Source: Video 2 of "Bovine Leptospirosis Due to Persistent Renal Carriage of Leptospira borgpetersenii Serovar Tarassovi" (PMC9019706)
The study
The authors collected urine from a US dairy cow over several months, tested it for Leptospira (spirochete bacteria), and characterised a cultured isolate, strain MN900, by genome sequencing, serotyping, protein and lipopolysaccharide profiles, and microscopy.

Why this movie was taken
It is one of three clips, one per strain, made to compare how live leptospires look and move. By file number and the text's citation, this one is the comparison strain Leptospira borgpetersenii serovar Hardjo strain TC129; no label in the frames confirms it. The other clips show MN900 and serogroup Ballum strain LR131. Bacteria were grown in HAN medium at 29°C to mid-late log phase, and 10 µl was placed on a glass slide under a coverslip. Single panel, dark-field: no stain or fluorescent marker; cells scatter light and appear bright on a dark background. Frame interval, duration and scale are not stated; the related still images are given as original magnification ×200.

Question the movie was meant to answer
What shape are the cells of this strain, and how, if at all, do they move?

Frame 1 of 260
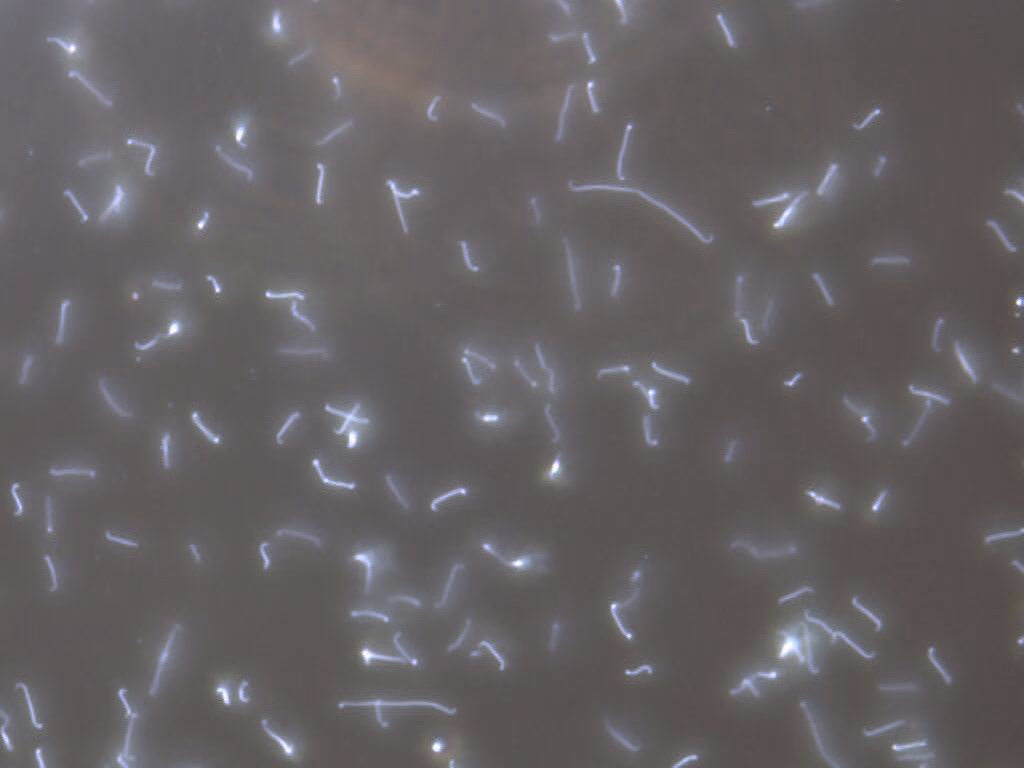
These leptospires are thin spirochetes whose body, a tightly coiled protoplasmic cylinder, is wrapped in an outer membrane. In Leptospira generally, one periplasmic flagellum is anchored near each pole and stays beneath that membrane. Its motor turns it against the cylinder, bending the end into a hook or spiral and rolling the body. Known work links a spiral leading end and hooked trailing end to directional swimming, while matching ends tend to leave a cell spinning in place. The movie asks which of these behaviours this strain, probably the cattle-adapted Hardjo strain TC129, shows in liquid, and with what cell shape.

The culture is now a dispersed population of mostly short, slender cells in no shared orientation. Many have one or both ends bent, giving hooked, C- or S-like outlines, as expected if periplasmic flagella shape the poles; the fine body coil is not resolved. Faint, blurred cells lie at other depths, so the population occupies a layer of fluid. A few filaments are several times longer, one kinked midway, perhaps undivided or end-to-end cells. Others cross or gather in small clumps, through adhesion or chance overlap. One frame cannot show whether any cell is swimming, spinning or drifting.

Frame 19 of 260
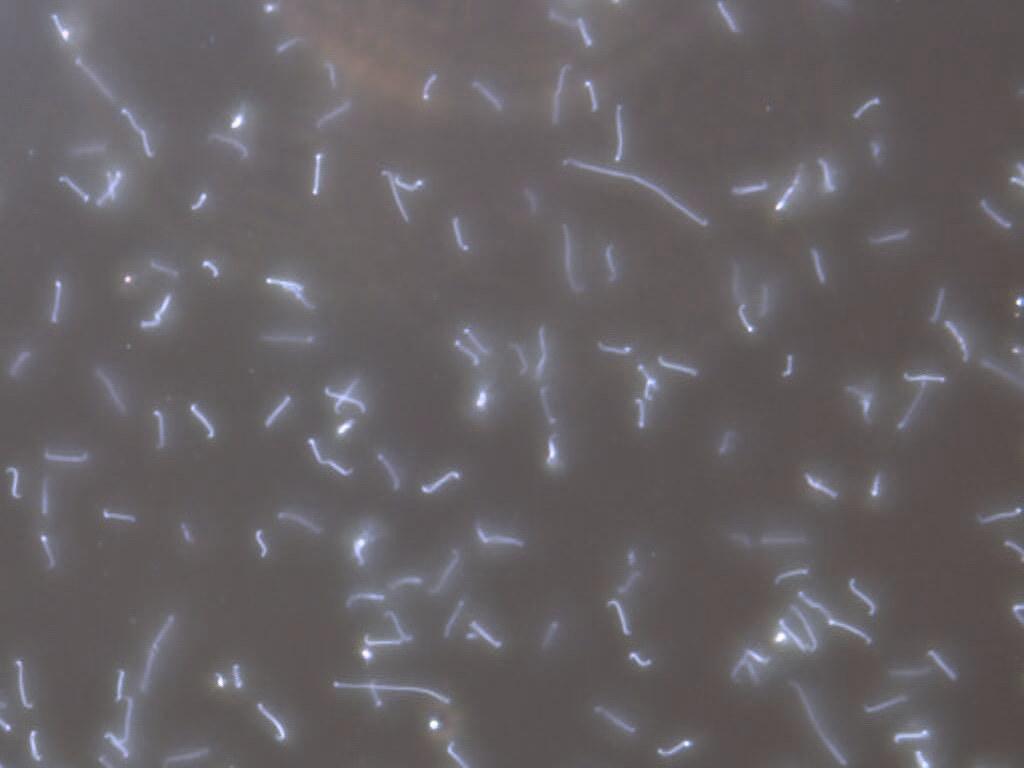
The leptospires are alive and actively turning, but almost none is travelling. Neighbouring cells, including the two long filaments, shift together by less than a short cell's length, which points to passive drift of the fluid. Against that drift, individual cells change outline within a few frames: hooks open, straighten and reappear, and some cells alternate between C-like and S-like forms. A rigid rod carried by flow would not do this, so the periplasmic flagella are probably rotating the two bent ends, partly independently, while opposing or matched thrust leaves each cell gyrating in place.

One bent cell below the crossed pair passes through an S-like form, shortens into a bright, compact shape, then opens out again, most likely because part of its body tipped along the viewing axis. The long filament near the top keeps its mid-body bend while its curled ends flatten. The crossed cells stay together, which favours attachment over chance overlap, though shared drift could also keep them close.

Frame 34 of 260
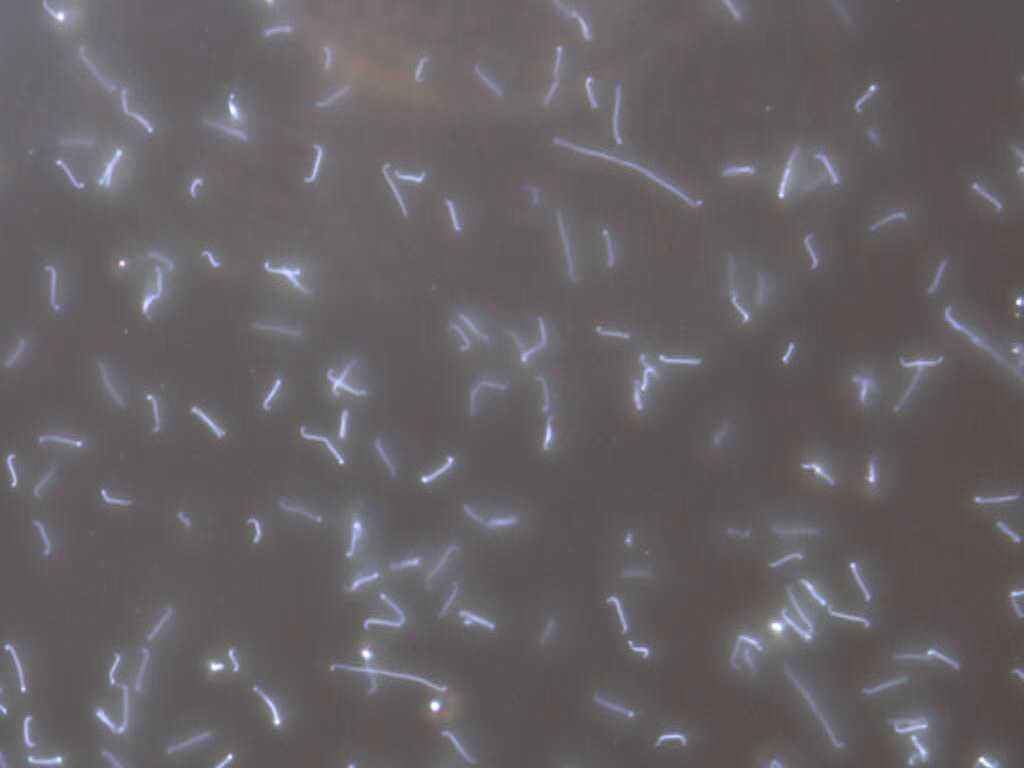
Most leptospires keep gyrating in place, but at least two now swim. A cell left of the crossed pair advances along its own axis by about a third of its length relative to its neighbours; its leading end has lost its wide hook while its trailing end still hooks. That fits the spiral-leading, hook-trailing form known to give thrust [PMC8837006], although a spiral is not resolved here. Above the bright cluster on the right, a blurred cell draws away along its axis from a partner it had seemed joined to, leaving a widening gap.

A short cell left of the central clump swaps S-like, C-like and nearly straight outlines within two or three frames, repeatedly. This fits bent ends revolving around a coiled body, so some of the apparent straightening is probably a hook turned edge-on to us.

Cells also tumble in depth. One that began as a compact bright spot, right of the crossed pair, opens into a small ring, then an arch, then a dim L-shape. It was probably nearly end-on and tipped toward the slide plane; motor-driven gyration or Brownian rotation could do that.

The crossed cells remain together, further supporting attachment. At lower left, an apparent filament now appears as two offset segments, suggesting two cells aligned or loosely joined; this does not establish division.

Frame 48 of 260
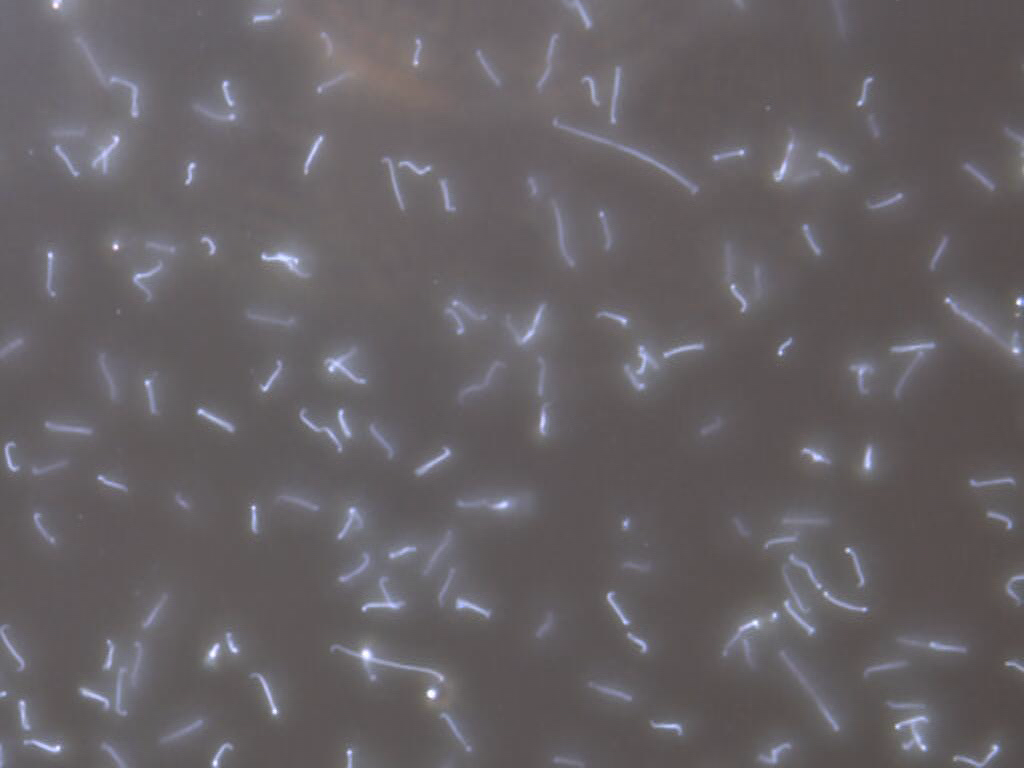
Most leptospires keep turning over without making headway, but the two swimmers continue. The cell left of the crossed pair gains more than another quarter of its length along its axis, hooked end trailing, and the blurred cell above the right-hand cluster widens the gap behind it. The short cell left of the central clump goes from C- to S-like to nearly straight, regains a hook, then straightens again, so its gyration repeats rather than settling into one form. The dim cell right of the crossed pair, last an L, swings one arm round into a shallow S and then alternates between S-like and nearly straight, as expected if its bent ends are rotating out of step.

Several bodies also hinge near their middle. Below the crossed pair, one folds to almost a right angle and reopens, while a bright, blurred cell farther down opens into an inverted V. These may be sister cells still joined end to end, each arm driven by its own flagella, though a single bent cell or two overlapping cells could look similar. The crossed pair still has not separated, again favouring attachment.

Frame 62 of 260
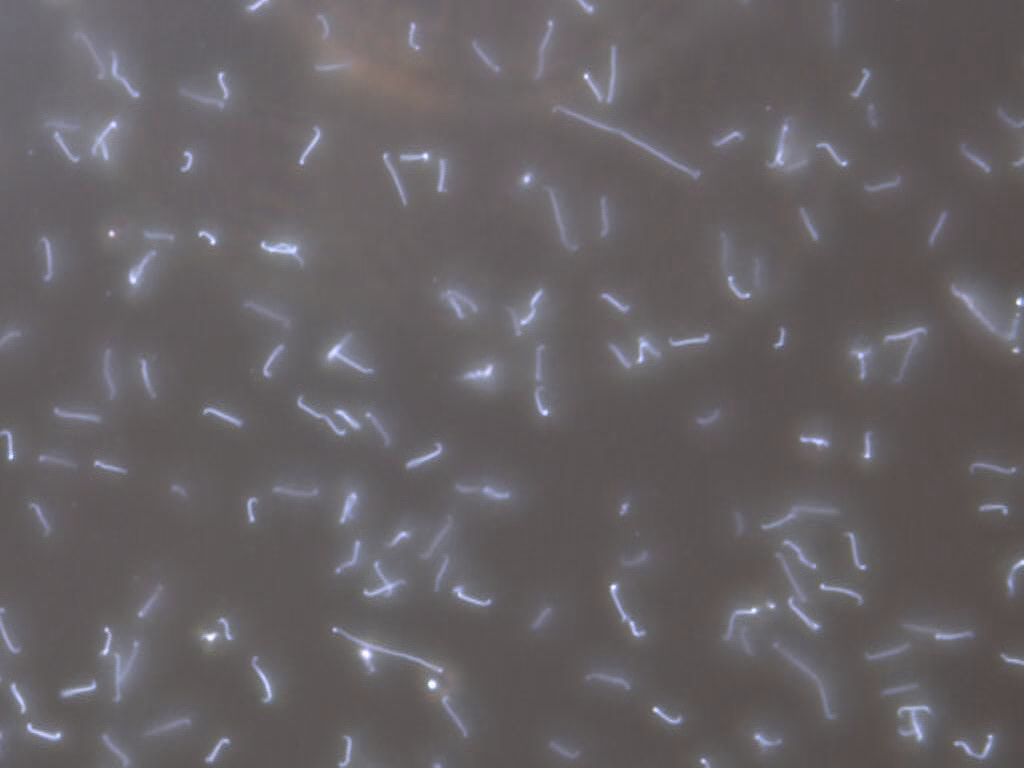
Most leptospires still spend their movement on gyration rather than travel, but the swimmer left of the crossed pair keeps advancing, and its path turns as its long axis turns. Passive drift would not follow the axis, so this is probably flagellar propulsion. The blurred swimmer above the right-hand cluster now has another cell's tip at its rear end, so a new apparent chain has formed by contact.

The dim cell right of the crossed pair goes from a shallow S to a bright, compact, jagged form and stays foreshortened, so its long axis has probably tipped toward our line of sight. A two-armed body to the right of the central clump does the reverse, extending from a bright spot with a dim arm into a dim rod. Flagellar rotation or Brownian turning could produce either.

Below the crossed pair, the hinged cell folds sharply again and reopens into an extended form, which points to a flexible body or joint being bent repeatedly. To its right, two segments stay end to end while the lower one hooks and the upper stays nearly straight, as joined cells with separately driven ends might. At lower right, however, another apparent chain now shows a clear gap, so end-to-end alignment alone does not prove attachment. The crossed pair persists.

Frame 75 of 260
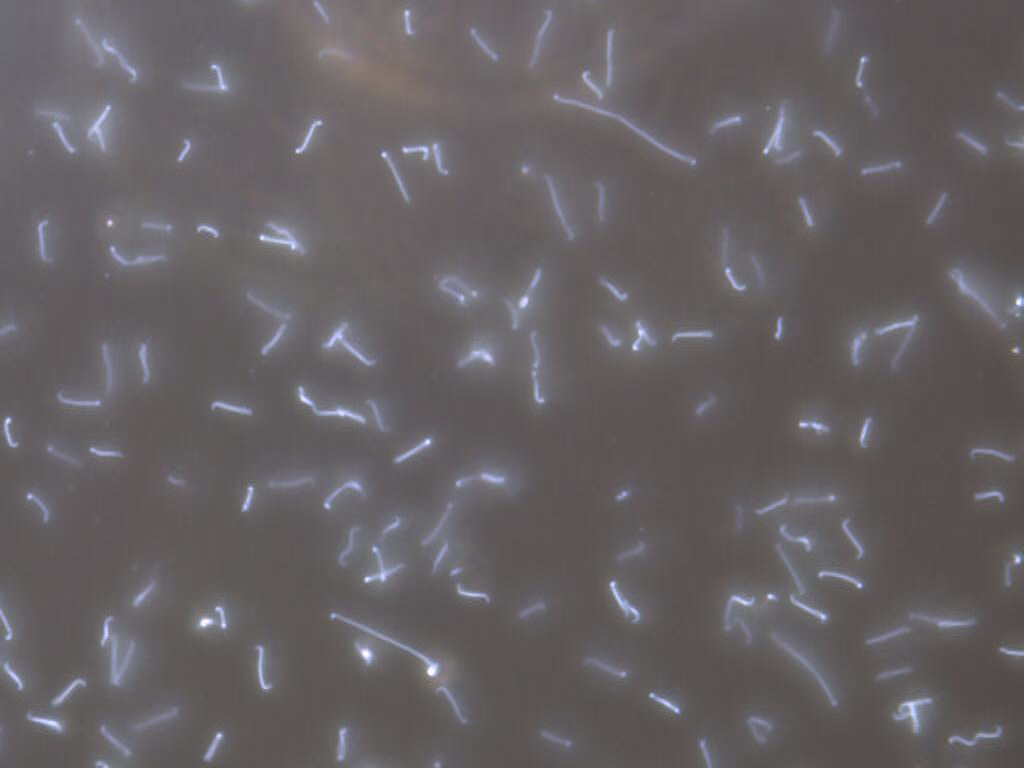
Most leptospires show two tempos of shape change and little travel, while the swimmer below and left of the crossed pair adds about another quarter of its length along its axis, its trailing end still hooked. The fast change is gyration of the ends: the short cell left of the central clump loses and regains its hook every few frames, as expected if a bent end revolves in and out of profile.

The slower one is unfolding. Just above that clump, a narrow hairpin widens steadily into an inverted U, then a broad arch. At upper left, a compact bright body opens through a U into an extended form with an upturned end. Each finishes longer than many neighbours, so these may be sister cells joined at a hinge, though one long flexible cell is possible. Flagellar thrust in the arms, elastic recoil or turning into the slide plane could all open them.

Below the persisting crossed pair, the hinged cell now lines up with its right-hand neighbour as a zigzag chain. Contact or overlap could explain this; it does not show joining.

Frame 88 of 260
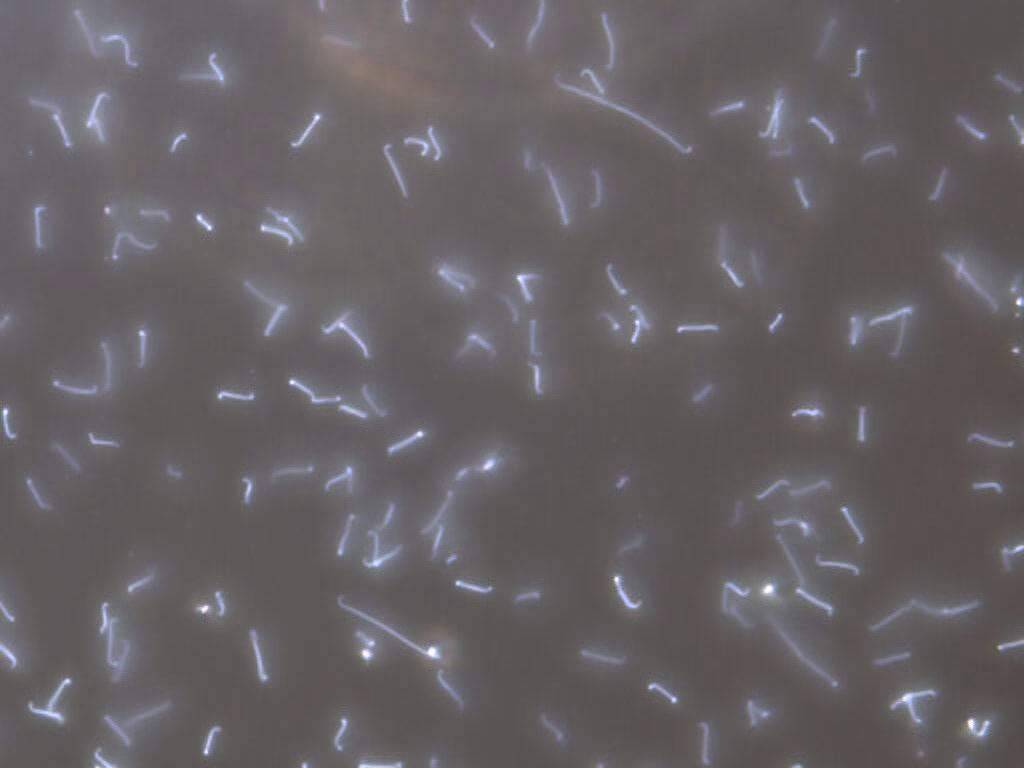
The leptospires keep bending and regrouping without clear travel, and these changes reverse. The arch above the central clump, which had been opening, folds back to a narrow inverted V, while the upper-left body exchanges its upturned end for a downturned one. My earlier "slow unfolding" therefore looks like one phase of repeated flexing or rolling; simple elastic recoil is less likely to explain it.

Below the persisting crossed pair, the zigzag chain comes apart: the upper cell first foreshortens, then straightens and bends again, and a gap opens at its right-hand neighbour. At lower right, two separate segments instead come end to end as a long, shallow inverted V. So some "chains" are probably transient contacts or overlaps, not undivided cells. Nearer the lower-right corner, a wavy body collapses within a few frames into a bright, compact U, probably by folding, tipping in depth, or both. Flagellar torque plausibly drives much of this, with Brownian turning contributing.

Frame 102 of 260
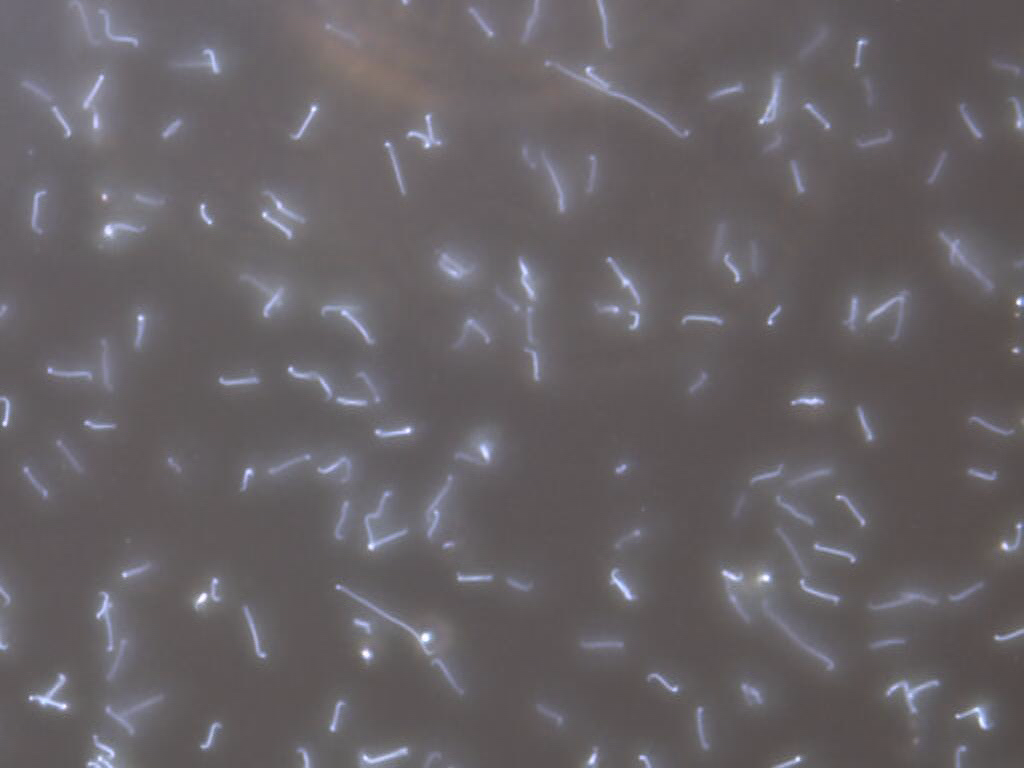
The leptospires keep rolling in place, and their ends now give better evidence of how. Two short cells, one to the right below the zigzag group and one near the left edge, alternate between a hooked end and a nearly straight body with a bright dot at that same end. A hook swung toward or away from us would scatter light as such a dot, so this strengthens the idea that bent poles revolve rather than unbend, presumably driven by periplasmic flagella. Because the swap occurs within two or three frames, the rotation rate may be undersampled. Most bodies move only with the shared drift; the swimmer left of the zigzag group creeps on along its axis.

Folding and contact also reverse. Near the lower-right corner, the compact U reopens into a wavy body, then bends into an arch. Just above it, the long inverted V parts at a clear gap again, favouring brief contact or overlap of separate cells over an undivided filament.

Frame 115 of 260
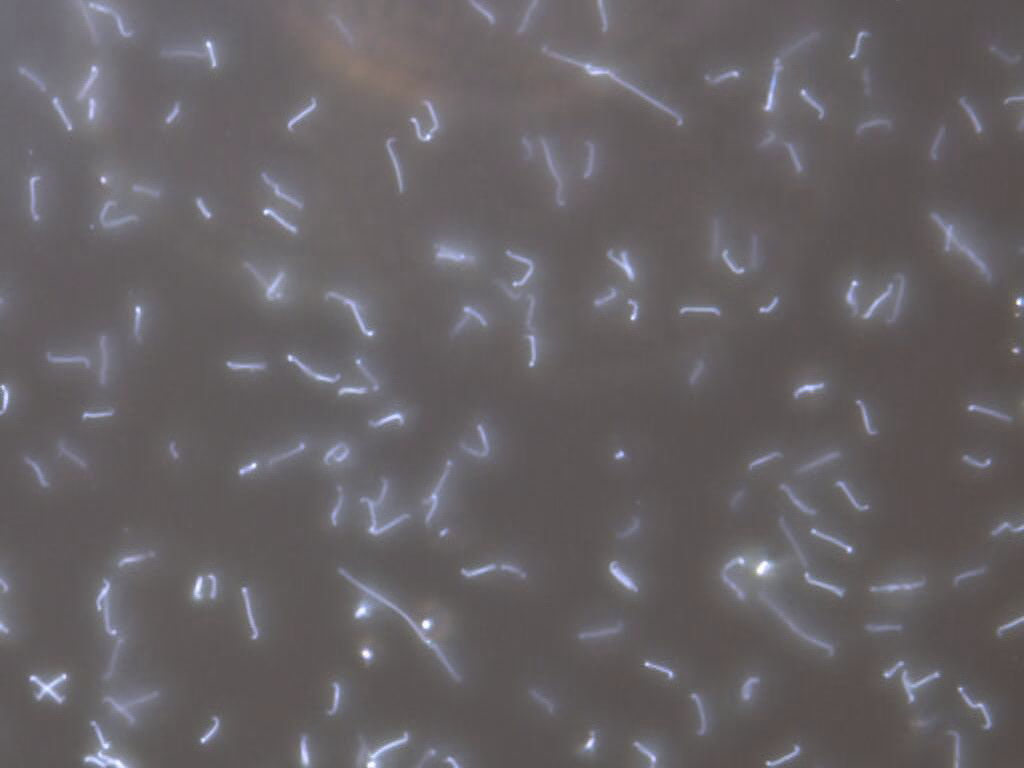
Most leptospires are still gyrating without travelling, while the swimmer creeps toward the hinged cell that has been below the crossed pair. Several bodies now show how far they can bend. Just above the central clump, the cell that was arched curls progressively until its ends meet or overlap in a small ring. A curved, flexible body rolling toward our line of sight could give this outline, so it does not prove that the ends touch. To its right, a cell goes from a bright spot with a dim arm to an extended form, back to the spot, then opens into a J. That repeat strengthens the link between bright spots and foreshortened segments, and suggests a body part revolving through depth.

At the top of the central vertical chain, a narrow folded form opens steadily into a hook, as flagellar torque, recoil or turning could produce. Below the clump, two separate cells come almost end to end with only slight displacement, again showing how chance alignment can mimic a chain. Near the lower-right corner, the arch passes through a compact form and reopens into a wavy body, repeating its earlier cycle.

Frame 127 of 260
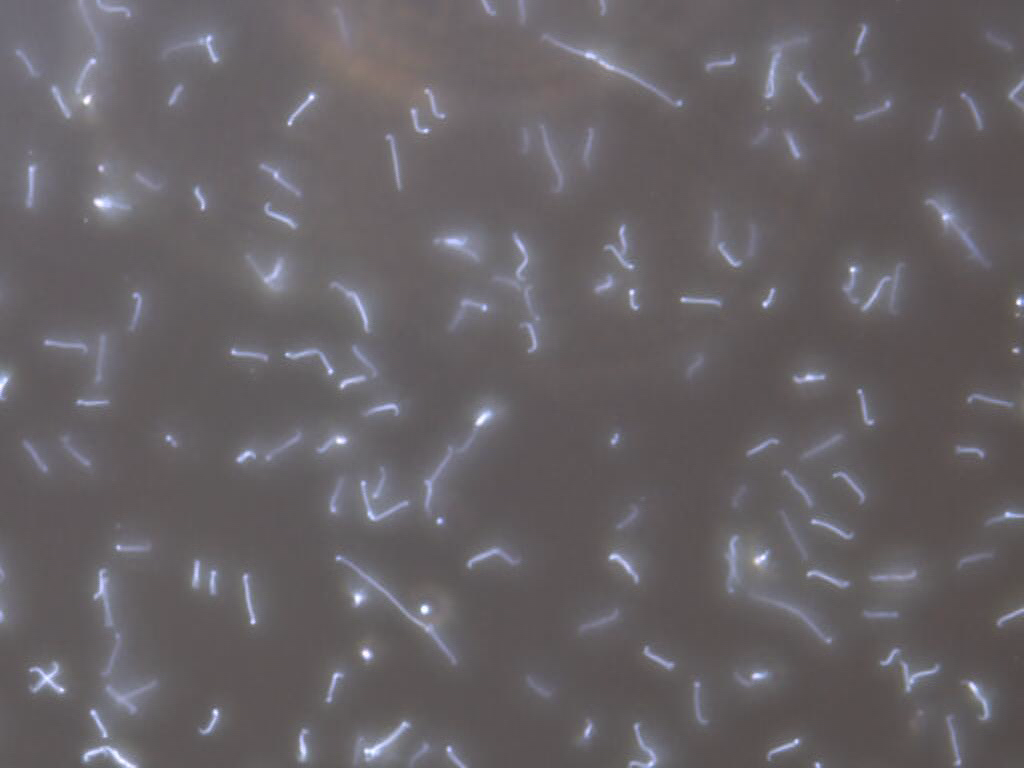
Most leptospires keep flexing and rolling without travelling, the creeping swimmer aside, and the curled shapes prove short-lived. Just above the central clump, the small ring opens almost at once into a hook, then becomes a short body with a bright spot at one end that persists. Its ends were therefore not stably joined; one arm has probably swung toward our line of sight.

To the right of the clump, the J-shaped body unfolds through an L into an extended form whose lower end lines up with the neighbouring chain. Its upper arm then collapses within about two frames to a bright spot while the lower arm stays in view, repeating its earlier cycle. Slow opening and abrupt foreshortening could reflect two arms turned by separate flagella, though Brownian tipping may contribute.

Below the clump, the two nearly end-to-end bodies now form a continuous, shallow inverted V. My earlier reading of two separate cells is thus less certain: a joined pair whose hinge was out of profile would look the same.

